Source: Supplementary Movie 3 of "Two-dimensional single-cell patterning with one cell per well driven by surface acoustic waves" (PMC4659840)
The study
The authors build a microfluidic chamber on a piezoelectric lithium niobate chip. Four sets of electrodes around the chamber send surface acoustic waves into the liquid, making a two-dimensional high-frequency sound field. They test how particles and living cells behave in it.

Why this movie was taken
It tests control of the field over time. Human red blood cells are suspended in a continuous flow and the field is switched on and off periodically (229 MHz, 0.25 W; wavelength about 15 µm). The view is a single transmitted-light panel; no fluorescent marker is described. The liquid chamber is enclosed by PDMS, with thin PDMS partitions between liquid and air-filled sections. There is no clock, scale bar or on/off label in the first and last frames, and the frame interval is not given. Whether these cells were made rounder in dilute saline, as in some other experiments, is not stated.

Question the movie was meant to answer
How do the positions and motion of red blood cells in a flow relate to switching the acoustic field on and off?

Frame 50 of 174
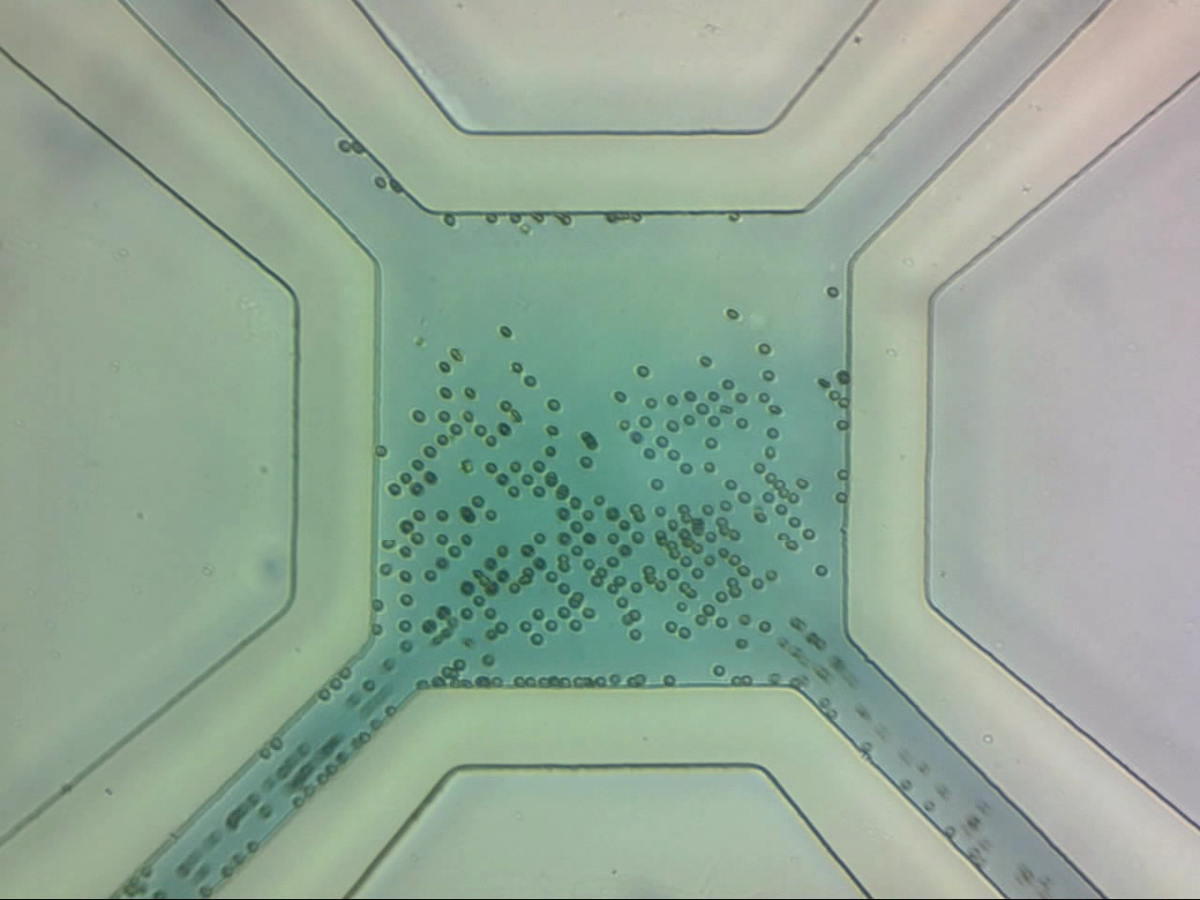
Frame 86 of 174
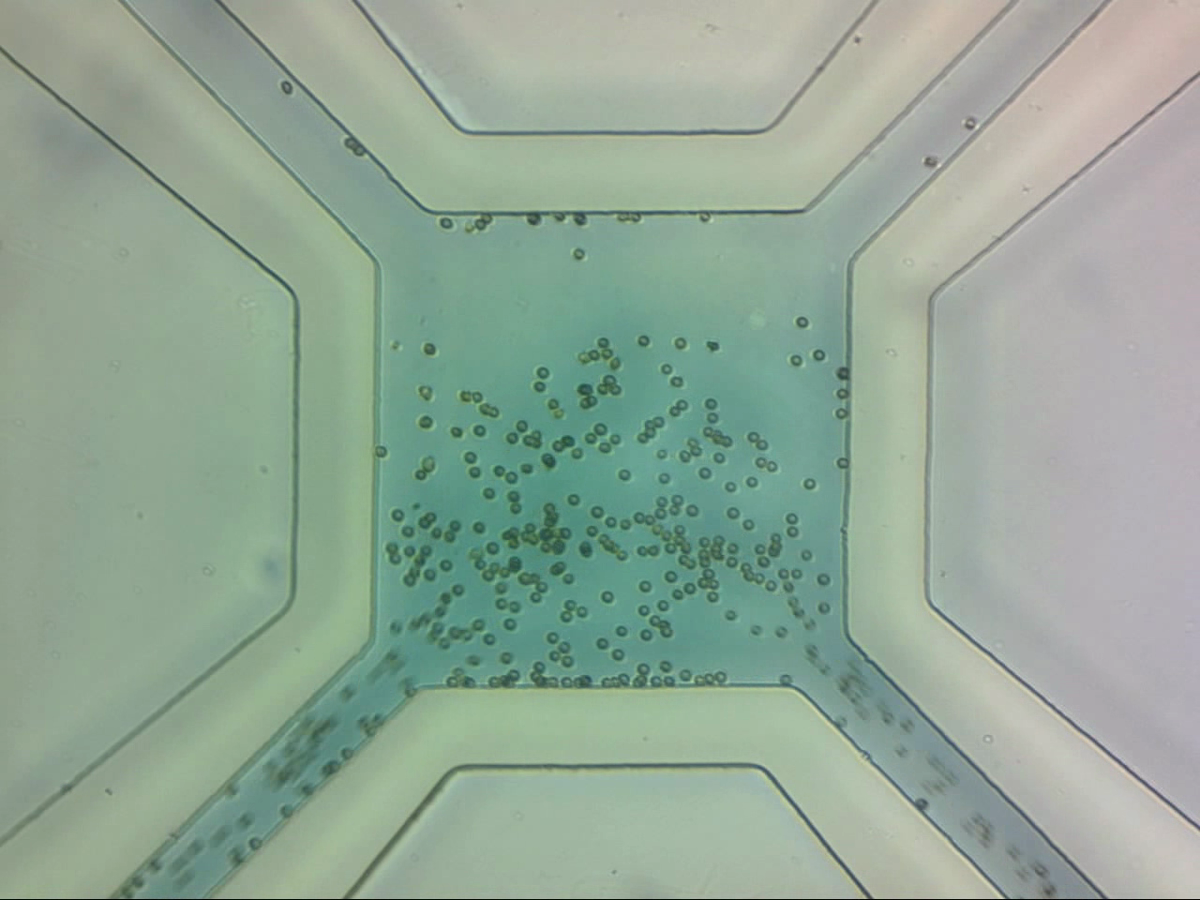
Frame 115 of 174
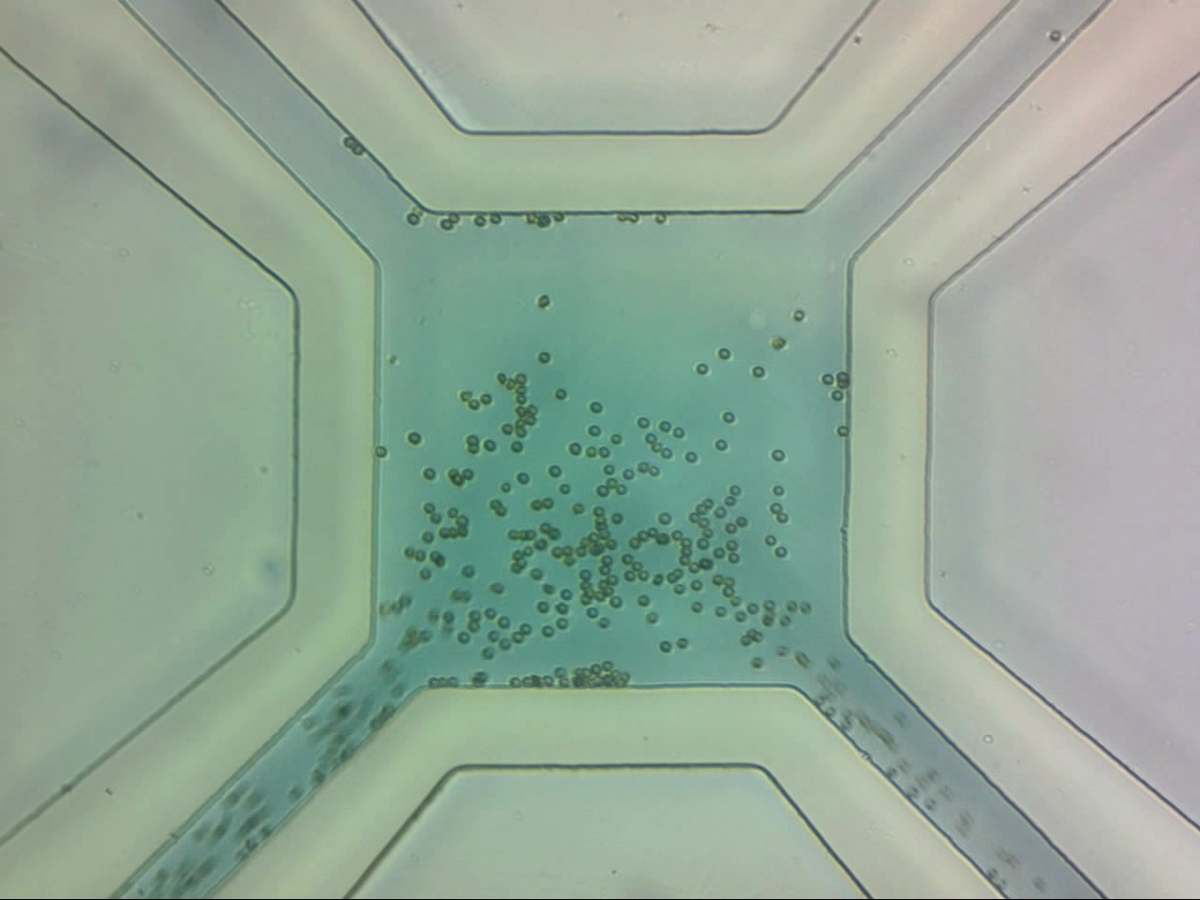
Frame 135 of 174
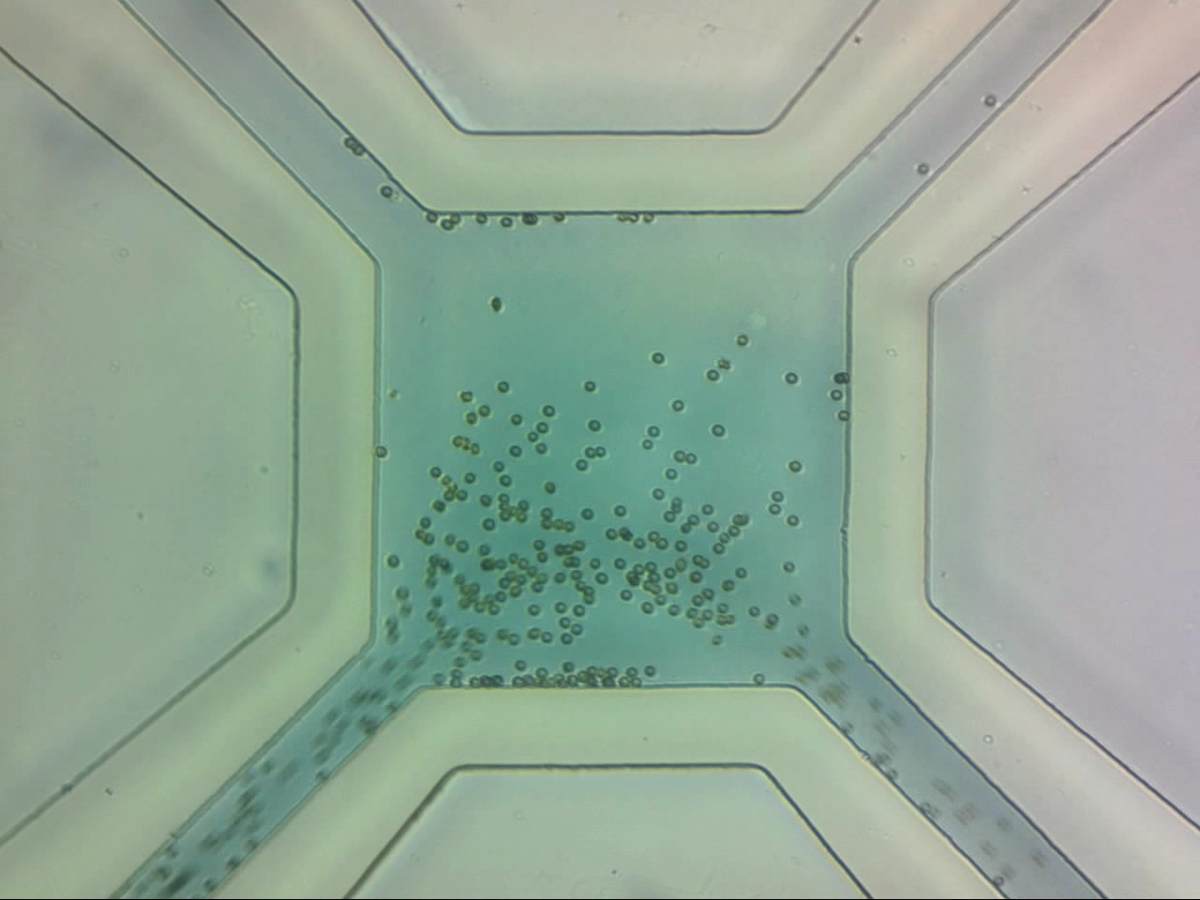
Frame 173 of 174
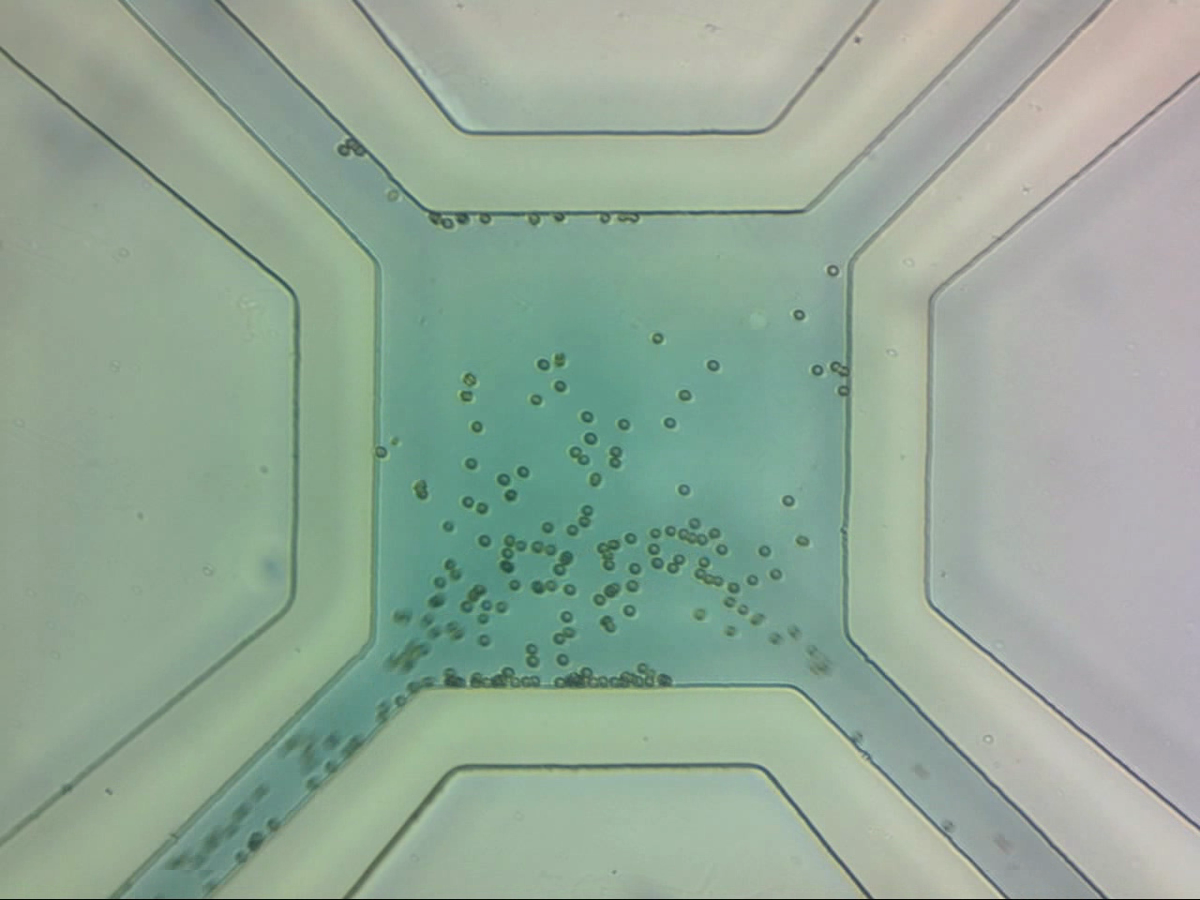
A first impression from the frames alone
One cell is held, runs up and left, is held again, then steps down and slightly right in successive holds. In the sampled frames what looks like the same cell stays put at 74-79. It runs up and left along the rows at 94-104 and barely moves at 118-123. Between 135 and 138, around capture, it drops by more than a cell width, and by 143 it has edged further down and to the right, against its usual leftward drift. At 158-163 it is almost still. My earlier notes said slip is always up and left; this cell weakens that. Because it is one cell, differences between cells in size or stiffness cannot explain the change. Inference: trap strength and the sideways push depend on place and may reverse toward the left, as opposing travelling-wave components or an acoustic streaming roll could do. A change in the cell's height, or in the field between holds, could also explain it.

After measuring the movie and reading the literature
One trapped blood cell slips both ways
One red blood cell, followed as a sound field was switched on and off, slid up and left along a line of the sound pattern in one hold and, in two later holds further left, moved about one trap spacing down and right, against the direction it drifts when the sound is off.

Does one red blood cell slip one way in an early hold and the other way later? Yes, for the one cell followed. Why is not established: flow during holds and cell height could not be measured.

Linked frame by frame from 67 to 173, the cell is unambiguous; at its largest jump the next detection is 69 px away. It is held at 74-80, then in the next hold never stops, riding one lattice diagonal up and left for about 45 px in each axis. It is held at 118-124. As the field returns at 136-137 it drops 13 px, which belongs to capture. It then moves (+10.7, +11.3) px by 141 and stays. In the last hold it sits about five frames, then accelerates down-right by about 10 px in each axis, which sampled stills missed. Other detections around it move at most 3.1 px in hold 7 (n=14) and 2.5 px in hold 8 (n=11).

Neighbours give rows every 24-25 px in x+y. Both down-right moves are about one row, and rows do not shift between holds. A nearest-site snap should need at most half a row, yet hold 7 could still be slow settling; I did not measure how far other cells settle.

The common up-left slip needs little new physics. With the field off, flow projected on this diagonal is -7.0 px per frame at the places of 172 fast slide steps, against -8.5 in holds: mostly drag along nodal lines. At the down-right sites the off-flow still projects up-left (-2.5 and -2.2), the wrong sign. Those values pool all off periods and may include this cell.

A push present only with the field on is therefore likely. The paper's Supplementary Note 1 offers a travelling-wave part strongest near walls. Against it, in hold 5 this cell moved up toward the top wall faster than the local flow. Streaming or height change is as open. Place alone fails, since neighbours stay. The cell lies elongated along the diagonal in holds, which may weaken its trap (inference).

The population count limits the claim: 8 of 131 long diagonal links go down-right; 2 are this cell, 1 is crowded and 5 are near the lower-right exit. One up-left link lies further left still. There is no reversal map. Other movies cannot test it.

The paper shows only stills of this experiment and no slip (Fig. 10). Travel along nodal lines and lattice-guided motion are known. This is a confirmed but small new case of a known kind. Slip maps with tracer beads and single transducer pairs would settle the cause.

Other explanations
1. Different cells joined: against, tracking. <2%.
2. Snap or slow settling to a site at capture: cannot be excluded for hold 7, where the cell never visibly rests between 136 and 141 (about 35%). It would move about 22 px in x+y against a half-row of 12. Hold 8 fits poorly, as the cell lingers about 5 frames before leaving, though lingering on the saddle between two sites and then falling is possible if the local rows differ from the extrapolation (about 15% for both moves). The typical settling distance of other cells was not measured.
3. Lattice shift or frequency change: against, rows unchanged within about 2 px over holds 6-8 and neighbours nearly static. <5%.
4. Bumping by another cell (the paper's mechanism): nearest other cell about 60 px in hold 7, 37 px in hold 8. Against for this cell; fits the hold-2 chain cell.
5. Background flow turning toward the lower-left exit: off-flow projection rises to about +1 px/frame further left and down, but is about -2 at the sites of the moves. It may explain why left-side cells rarely slip up-left. Flow in holds may differ. About 20%.
6. Streaming roll or change of height as main driver: not testable; about 30%.
7. Place alone: insufficient, neighbours at the same place stay held. Shape, posture or height of this cell must matter, or chance at the edge of a trap.

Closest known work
NEAREST: PMC4659840 (source, opened): same device; edge travelling waves and deliberate biasing that moves particles from well to well. Left as new: in a field not described as biased, one cell moves in both senses along lattice diagonals.
PMC5539529 (opened, passages): in two orthogonal standing waves particles travel along nodal lines under radiation force and streaming. Differs: low-frequency bulk waves, no reversal of one particle.
PMC7588430 (opened, passages): directional locking, particles driven over a periodic trap array leave the drive direction. Differs: simulation, optical traps, no sign change.
PMC6200821 (opened, passages): asymmetric acoustic fields orient red cells; no lattice.
PMC7251103 (opened, passages): channel walls modify travelling-SAW fields near boundaries.
PMC5590452 (opened, passages): attenuation in SAW force; cites Devendran et al. 2016 on travelling-wave components in SSAW, not found by search and not read.

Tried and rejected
Stage drift and duplicate frames as causes: rejected. Lattice shift between holds: rejected. A place-only reversal map: rejected; 3 of 8 down-right links are on the left (1 crowded), 5 of 8 near the lower-right exit, and 1 up-left link lies at x 390-450. That last one, at (439, 339) in hold 1, moves 18 px in x+y, mostly within 5 frames of onset; it may be settling but counts against a clean reversal. Feed-channel speed as a flow gauge: upper-right channel cells mostly stop in holds, so they look trapped and cannot report flow; one cell leaves by the upper-left channel in hold 1 and cells keep moving along the lower-left exit, so flow is not simply stopped. The first channel kymograph used a wrong axis and was redone. Not run: local off-flow without this cell and by period; settling distances of other cells at capture; hand review of the automatic links.

